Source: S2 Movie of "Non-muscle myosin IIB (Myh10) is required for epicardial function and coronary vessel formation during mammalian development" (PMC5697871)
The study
The authors examine mouse embryos carrying Myh10 mutations and ask what the heavy chain of this cytoskeletal motor protein (NMHC IIB) does in the developing heart, including in the epicardium, its outer epithelial layer.

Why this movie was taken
It is the mutant half of a pair; S1 Movie is the wild-type control. Epicardial cells were grown out from ventricle explants of E11.5 Myh10∆/Myh10∆ embryos (exon 2 deleted, no full-length NMHC IIB) on gelatin-coated plates. The explants were removed, and the cell layer was scratched with a P10 pipette tip, leaving a denuded area. One field, a single greyscale transmitted-light view with no fluorescent marker, imaged every 10 min for 20 h at 37°C. Coloured, numbered lines are manual tracks (MTrackJ in ImageJ) of ten cells chosen at the wound edge at the start; the colours only tell cells apart. No printed clock or scale bar.

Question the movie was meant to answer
How do epicardial cells lacking NMHC IIB behave after a scratch in culture, and how fast and how directly do the tracked cells move, if they move?

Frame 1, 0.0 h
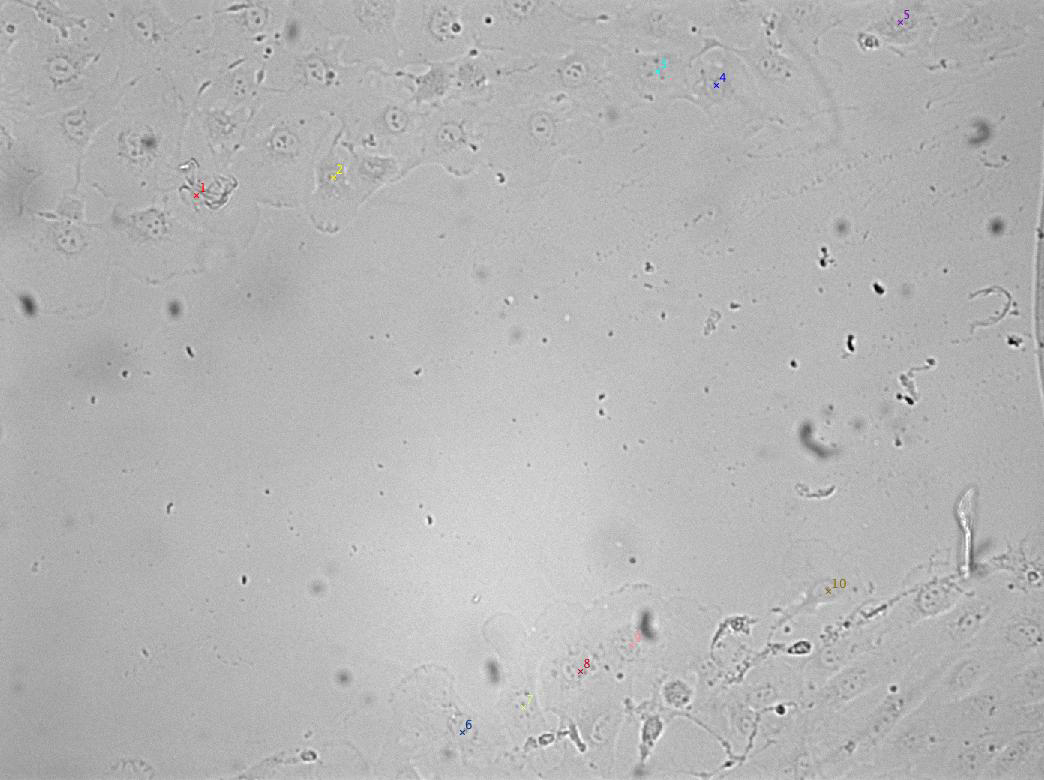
These are epicardial cells, the mesothelial sheet that covers the heart and supplies cells to it by epithelial-to-mesenchymal transition. When a sheet like this is cut, edge cells normally polarise toward the free space: actin polymerisation pushes out a lamellipodium, integrins grip the matrix (here gelatin), and non-muscle myosin II pulls the body forward and releases the rear, while junctions transmit tension to the cells behind. In other cell types, NMHC IIB acts mainly in the cell centre and rear, stabilising front-rear polarity and helping move the nucleus. These cells lack full-length IIB, though IIA probably still provides some contractility. The experiment asks whether they can still advance, and whether speed or directional persistence suffers.

At the start, two margins face a wide, cell-free gap. Edge cells are spread very thin, with oval nuclei and distinct nucleoli. Some have already begun protruding: cell 2 has a rounded, ruffled lamella, and broad, faint lamellae fan out around cells 6 and 8. So loss of IIB does not prevent spreading or protrusion. Behind cell 10, more elongated cells lie roughly parallel, while shrunken, stringy remnants along that margin are probably cells damaged by the scratch. Whether protrusion becomes net migration cannot be judged from one frame.

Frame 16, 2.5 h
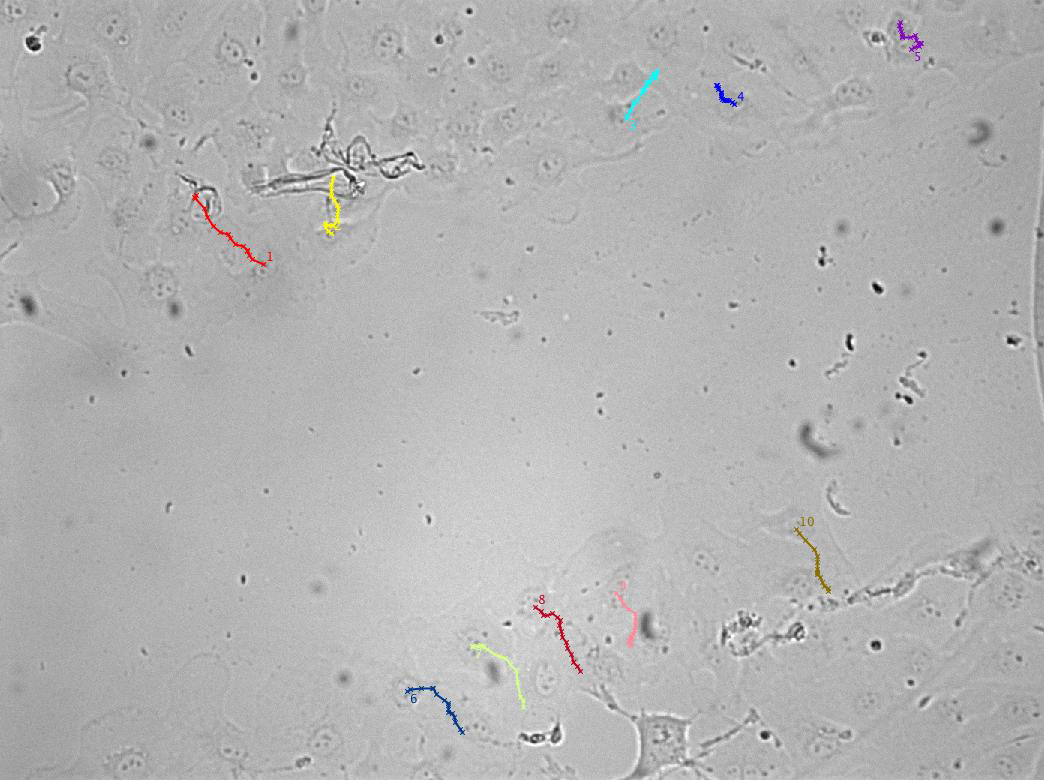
Protrusion has become net migration: edge cells on both margins are carrying their bodies into the gap, so full-length NMHC IIB is not essential for early advance. The nucleus next to cell 1 moves forward too, so the motor can be spared for moving the cell body here; IIA probably supplies the traction, though nothing visible shows that.

The response is uneven. Cell 1 goes farthest, almost straight, over roughly three nuclear diameters. Cells 3 and 10 also keep a direction. Cell 2 advances, then stalls after about 1.7 h, while cells 4 and 5 cover little ground and cell 5 zigzags. Cells 6, 7 and 8 set off toward the gap, then swing sideways the same way, which could mean coupling through junctions, shared guidance from free space, or weak front-rear polarity. Only the wild-type movie can show whether this wandering is abnormal.

Behind cell 8, a compact angular cell now borders a rounded opening in the sheet, probably through local retraction.

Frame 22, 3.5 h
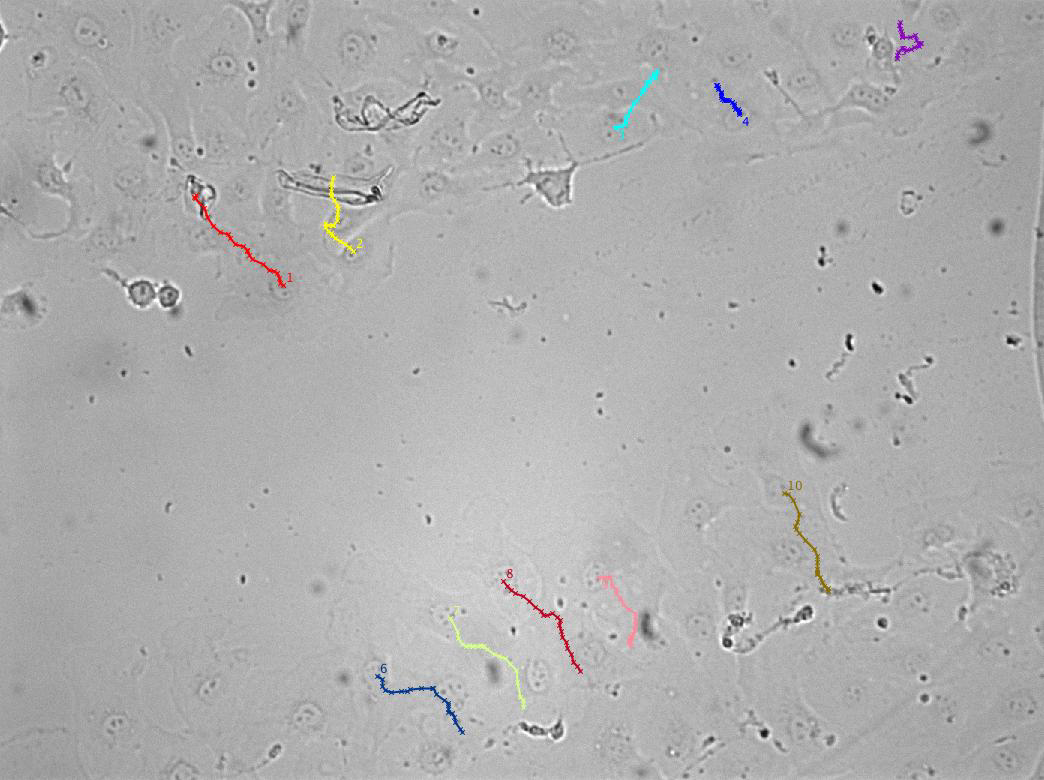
Edge cells keep migrating, and some cells in these layers also draw in, split and respread within 20–30 min, so losing full-length IIB has not abolished strong contractility; IIA is the likely motor. The angular cell behind cell 8 becomes two bodies with a bright cleft between them at 2.7 h, and by 3.0 h both lie flat side by side and the opening has closed, which is the course of a division. The cell to the rear and side of cell 1 follows: flat at 3.2 h, its nuclear outline already faint, compact at 3.4 h, then two slightly unequal round bodies meeting at a narrow neck, with a thin tail, at 3.5 h. Cleavage after brief mitotic rounding is the best reading, although chromosomes aren't resolved. Also at 3.5 h, a previously flat edge cell between cells 2 and 3 pulls its body in, leaving a long process attached to its neighbours.

Cell 2 resumes at an angle after its stall, cell 5 doubles back, and cells 6 and 7 turn toward the gap again. Their sideways swing was therefore temporary, which favours intermittent repolarisation over fixed misdirection. Cells 1 and 10 persist, cell 1 more slowly.

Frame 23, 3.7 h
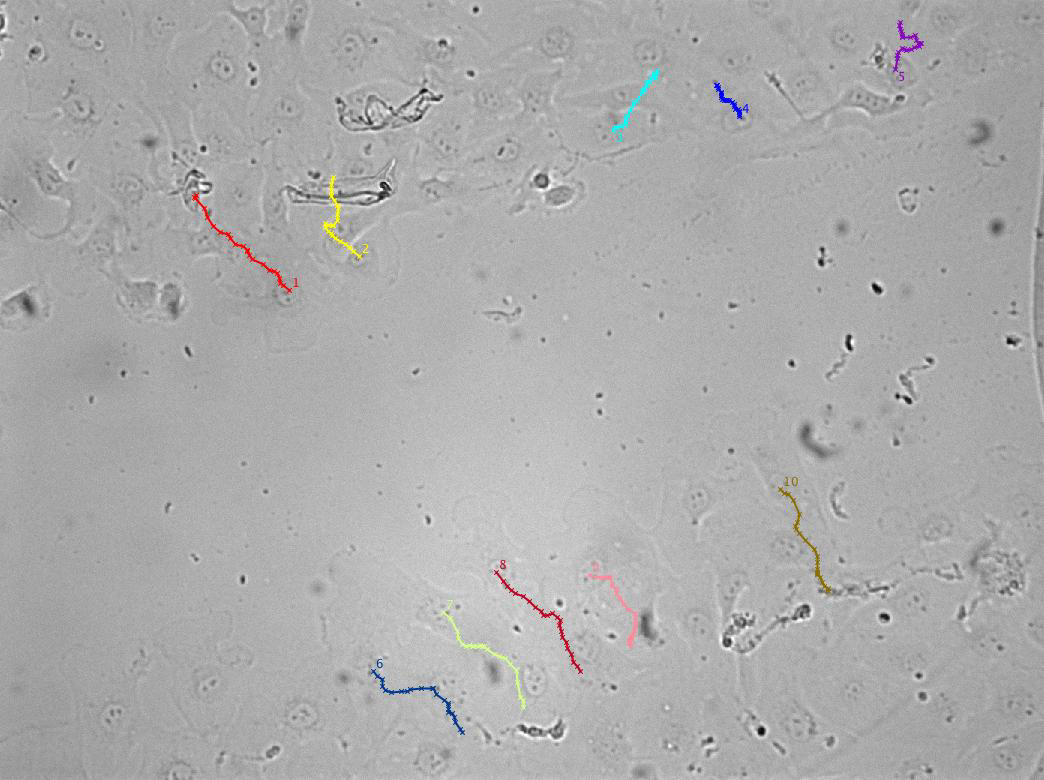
The cell behind and to the side of cell 1 has re-adhered as a pair. Its two round bodies are now low, flattened patches lying side by side with a cleft between them, as expected of daughter cells leaving mitosis: cortical tension falls and adhesions to the gelatin re-form. Two nuclei are not resolved, so a contracted, lobed cell settling again is not strictly excluded, but it is the weaker reading.

The edge cell between cells 2 and 3 follows a similar course. It loses its angular shape and becomes a small round body beside a larger oval one, leaving thin fibres toward its neighbours. This could be mitotic rounding and cleavage, or severe contraction with blebbing; whether both bodies respread should help decide.

Meanwhile, migration continues. Cell 1 pushes a thin, broad lamella ahead of its nucleus, cell 8 advances, and cell 5 now heads toward the gap. Cell 9 still moves sideways despite the free space ahead.

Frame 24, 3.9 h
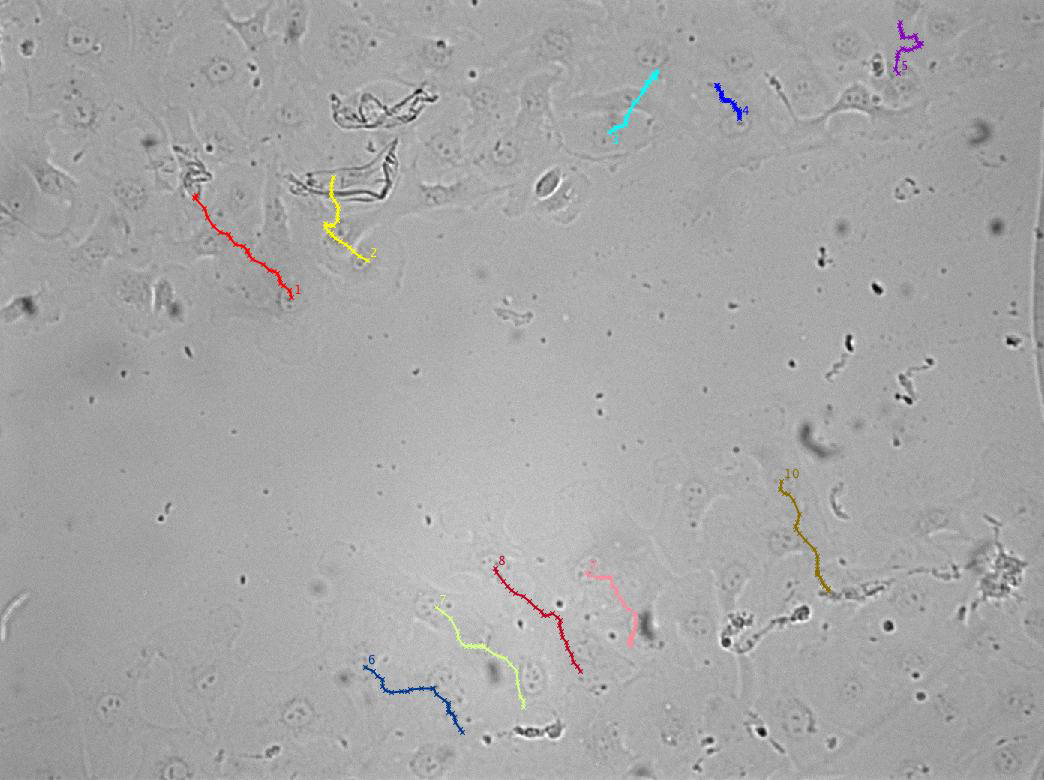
The edge cell between cells 2 and 3 is re-adhering, as the pair behind cell 1 did. Within one interval its small round body becomes a larger, lens-shaped one, and its partner flattens and puts out a thin skirt of lamella. Two bodies of more similar size, with at least one respreading, make division more likely, since a bleb would usually be drawn back in. No nuclei or cleavage furrow are resolved, so contraction and recovery remain possible. If it is cytokinesis, full-length IIB is not needed to complete it here, perhaps because IIA powers the furrow; in cardiomyocytes, IIB loss is known to impair cytokinesis.

The pair behind cell 1 stays flat and side by side. Migration continues in small steps: cells 6 and 7 advance obliquely into the gap, cells 2 and 10 keep their headings, and cell 1 inches on. Cells 5, 8 and 9 barely move, so speed still varies widely along each margin.

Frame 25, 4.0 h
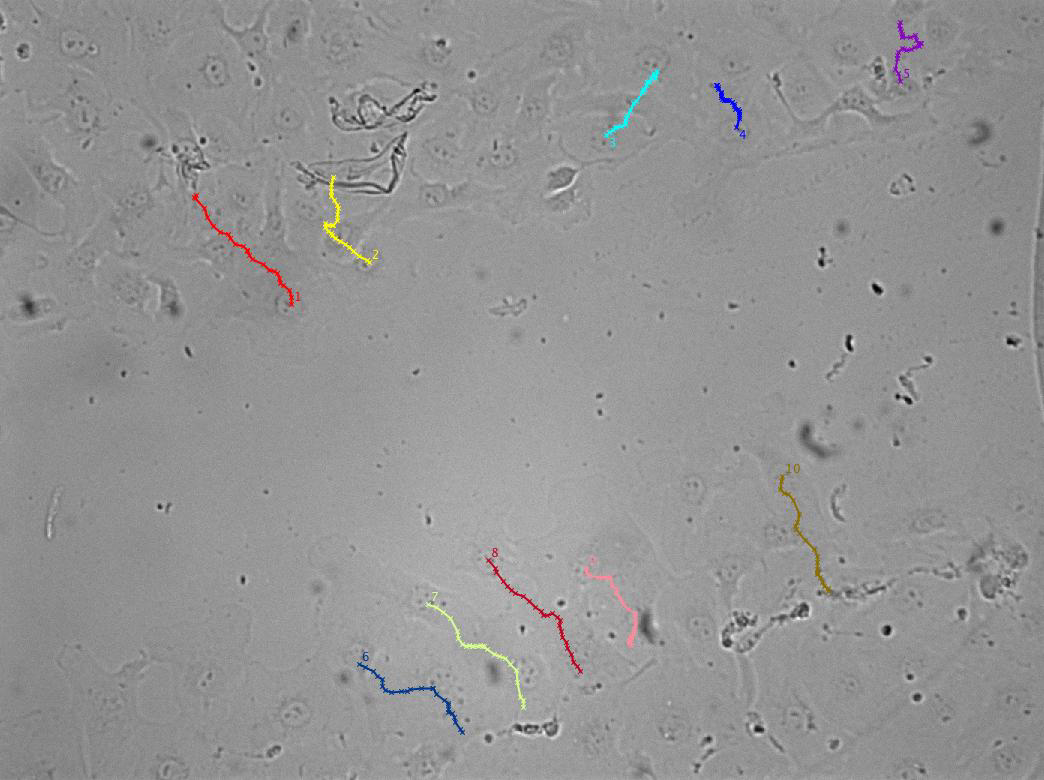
The pair between cells 2 and 3 keeps re-adhering, and the second body now joins in. The lens-shaped body, smooth and refractile at 3.9 h, becomes angular and lower, while its partner stays low and attached next to it, with a bright cleft between them. Both bodies re-spreading separately is what daughter cells do after cytokinesis, when cortical tension falls and integrin adhesions re-form, so division is now the better reading, although two nuclei still cannot be made out. The pair behind cell 1 also remains flat and side by side, with no sign of fusing back into one cell.

The sheet advances slowly. Cells 4 and 5 step toward the gap, and cells 6, 7 and 8 move obliquely into it along similar headings, consistent with shared guidance or junctional coupling. Cell 8 resumes after its brief pause. Cells 1, 9 and 10 creep forward and cell 2 hardly moves, so pausing remains a matter of individual cells.

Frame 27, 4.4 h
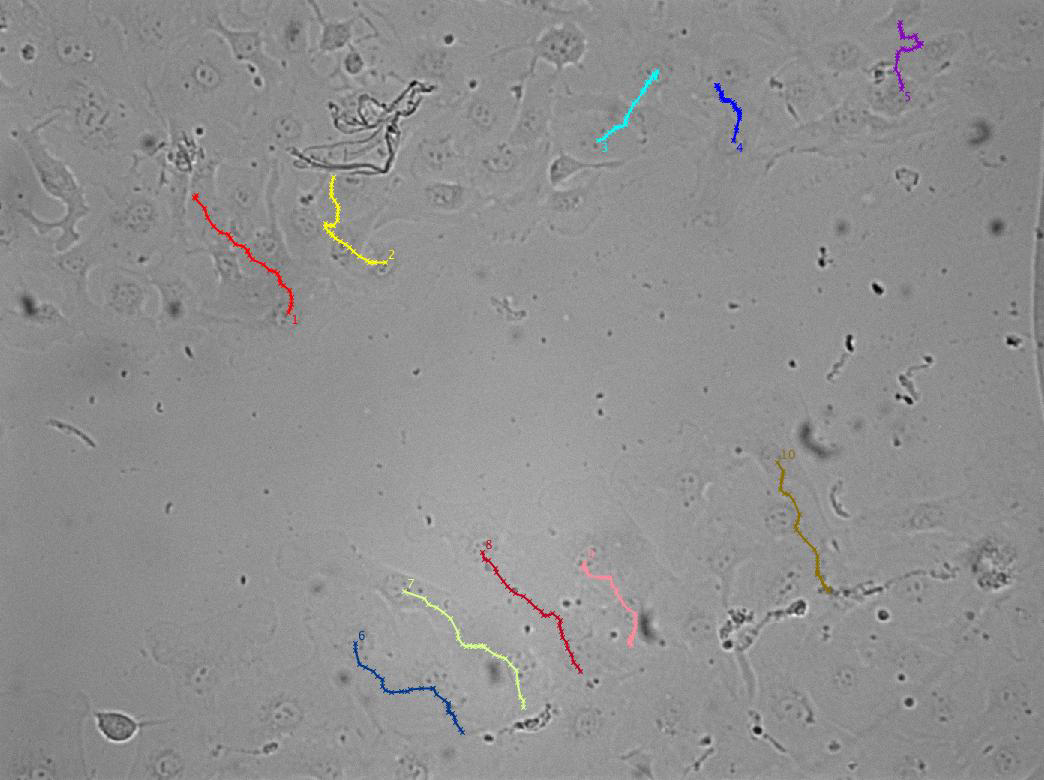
Contraction spreads to more cells while earlier ones re-adhere. The flat cell farther along the margin from cell 6 pulls in to a triangle at 4.2 h and a compact, refractile oval with one thin tail by 4.4 h. High cortical tension could be rounding it for mitosis, or it may have simply retracted; a cleavage would decide. Behind cell 3, another flat cell draws in, leaving fine retraction fibres, and behind cell 1 a cell becomes lobed, with gaps opening around it. The star-shaped cell between cells 4 and 5 instead flattens again, so these retractions can be reversible.

In the presumed daughters between cells 2 and 3, one extends a tapered process along the margin while its partner lies flat, further supporting division.

Migration persists: cell 7 advances most, obliquely, cell 6 turns more directly into the gap, and cell 10 keeps its heading. Cell 2 veers parallel to the edge and cell 9 scarcely moves, so directional control still differs between cells.

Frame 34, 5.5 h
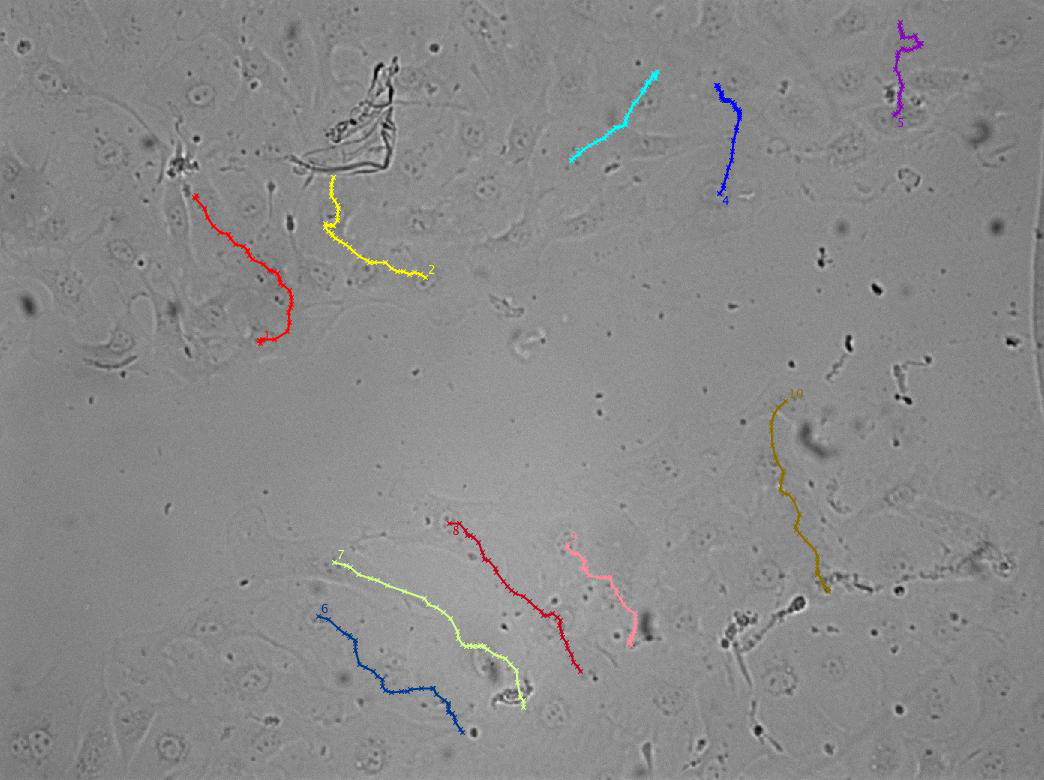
A cell on the cell 6 side of the gap has divided, which settles the question left at 4.4 h. The compact oval farther along that margin becomes two similar, joined bodies at 4.5 h, and by 5.0 h they have flattened into neighbouring cells. Two other contracting cells do the same: the lobed cell far behind cell 1 rounds at 4.5 h, is two bodies joined by a narrow bridge at 4.7 h and two low patches by 5.0 h, and the cell that drew in behind cell 3 is paired by 4.5–4.7 h. Rounding, cleavage and respreading therefore proceed here without full-length IIB, with IIA a likely furrow motor, though three divisions cannot exclude subtler cytokinesis defects.

Both margins keep advancing. Cell 7 moves farthest, obliquely, with cells 6 and 8 on similar headings; cells 4 and 10 advance more directly, and cell 9 resumes. Cell 1, earlier the straightest, turns along the edge between 4.7 and 5.0 h and then nearly stalls, so persistence is temporary even in a strong migrator. Cell 2 also follows the edge, while a broad, thin lamella spreads between it and cell 1: protrusion toward free space continues although these tracked cells have turned.

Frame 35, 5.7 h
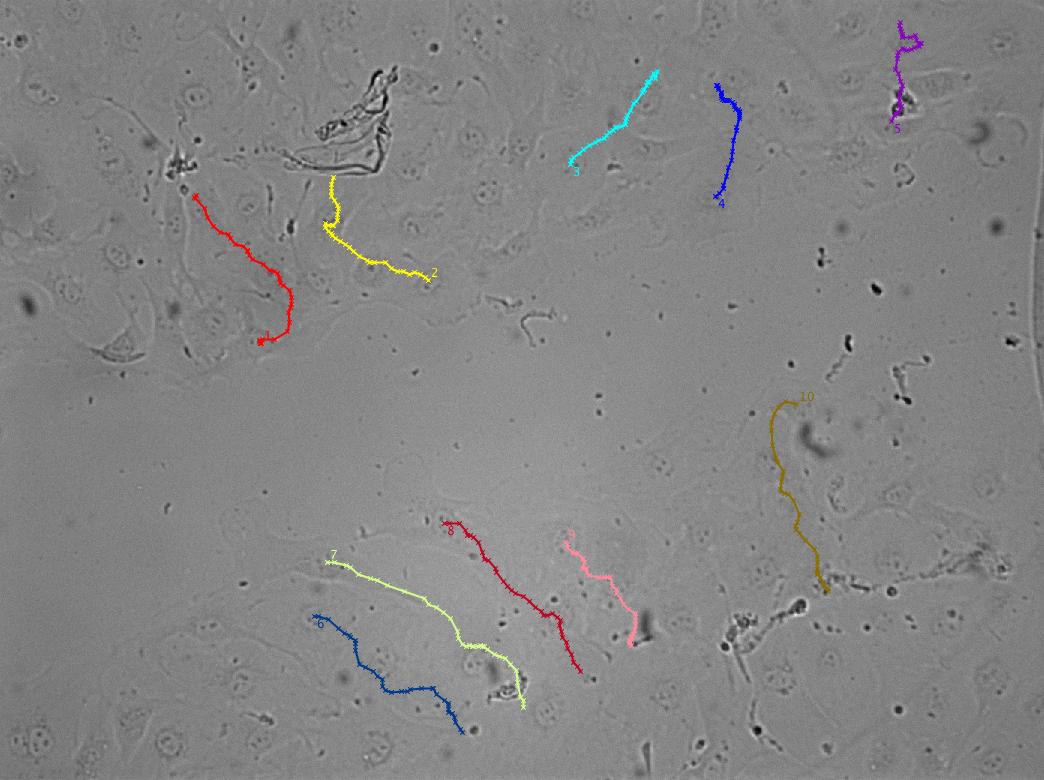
The sheet changes little over this interval, with protrusion still outpacing movement of the cell bodies. The leading edge beside cell 2 shows as a thin, scalloped lamella reaching well ahead of its nucleus, continuous with the smoother arc toward cell 1. A focus shift sharpens this edge, so I can't say how much is new growth. Cell 1 stays parked behind it and cell 2 takes only a small step, now angled slightly more toward the gap. Actin-driven spreading thus continues without full-length IIB while these bodies lag. Weak coupling of the nucleus to the front could explain that, but so could an ordinary pause.

Cells 7 and 8 keep moving, mostly sideways along their margin, with faint rounded lamellae ahead of them, and cell 5 steps toward the gap. Cell 10, long one of the most direct migrators, has curved and now runs along the edge. Like cell 1's turn, this suggests that direction is repeatedly reset, though only the wild-type movie can show whether that is abnormal.

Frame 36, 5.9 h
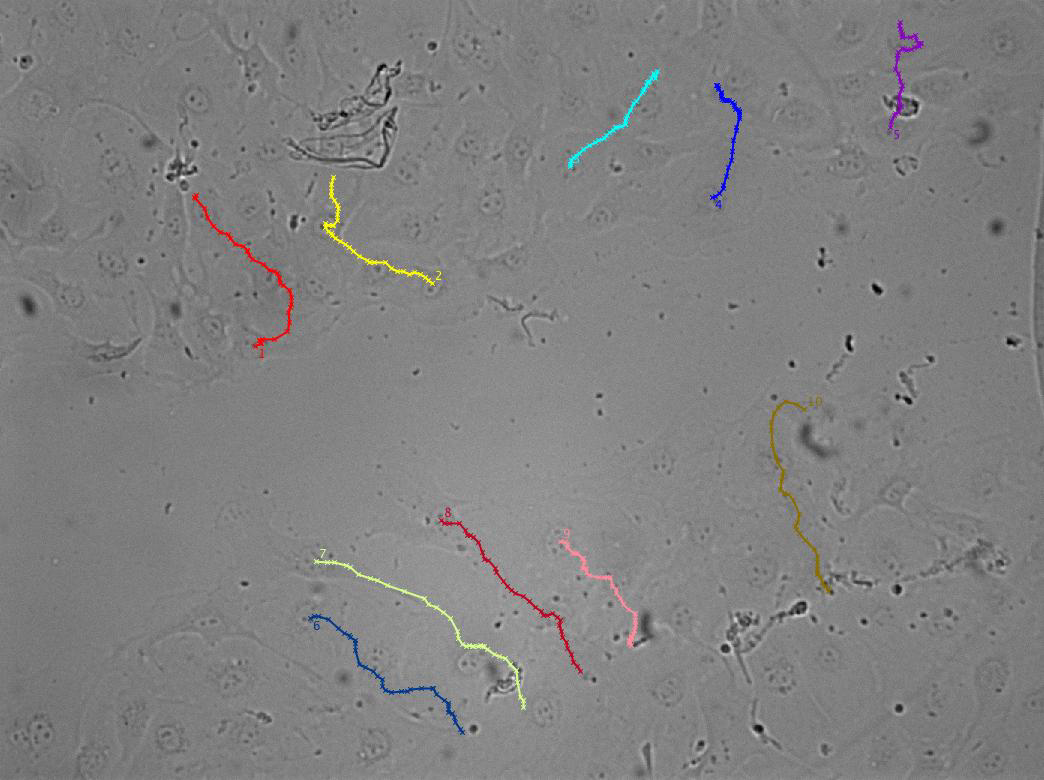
The sheet changes little over this interval: the front holds while the bodies creep. The thin lamella ahead of cells 1 and 2 keeps its reach, although its scalloped rim now looks smoother and fainter, which focus alone could explain. An edge that neither collapses nor visibly grows is probably adhered to the gelatin, with actin assembly roughly balanced by rearward flow. Without full-length IIB these cells can therefore hold a spread front during a pause, at least briefly.

Cell 2's nucleus edges toward that front, and cell 1 ends its near-stall with a small oblique step, mostly along the margin. Cell 7 is again the fastest but still moves sideways, as cells 6 and 8 do more slowly. Cell 5 heads into the gap, cell 3 barely moves, and cell 10 goes on curving, now slightly back toward its own sheet. Motility thus persists while much of the movement does not directly close the wound; the wild-type control is needed to judge whether that is a IIB defect.

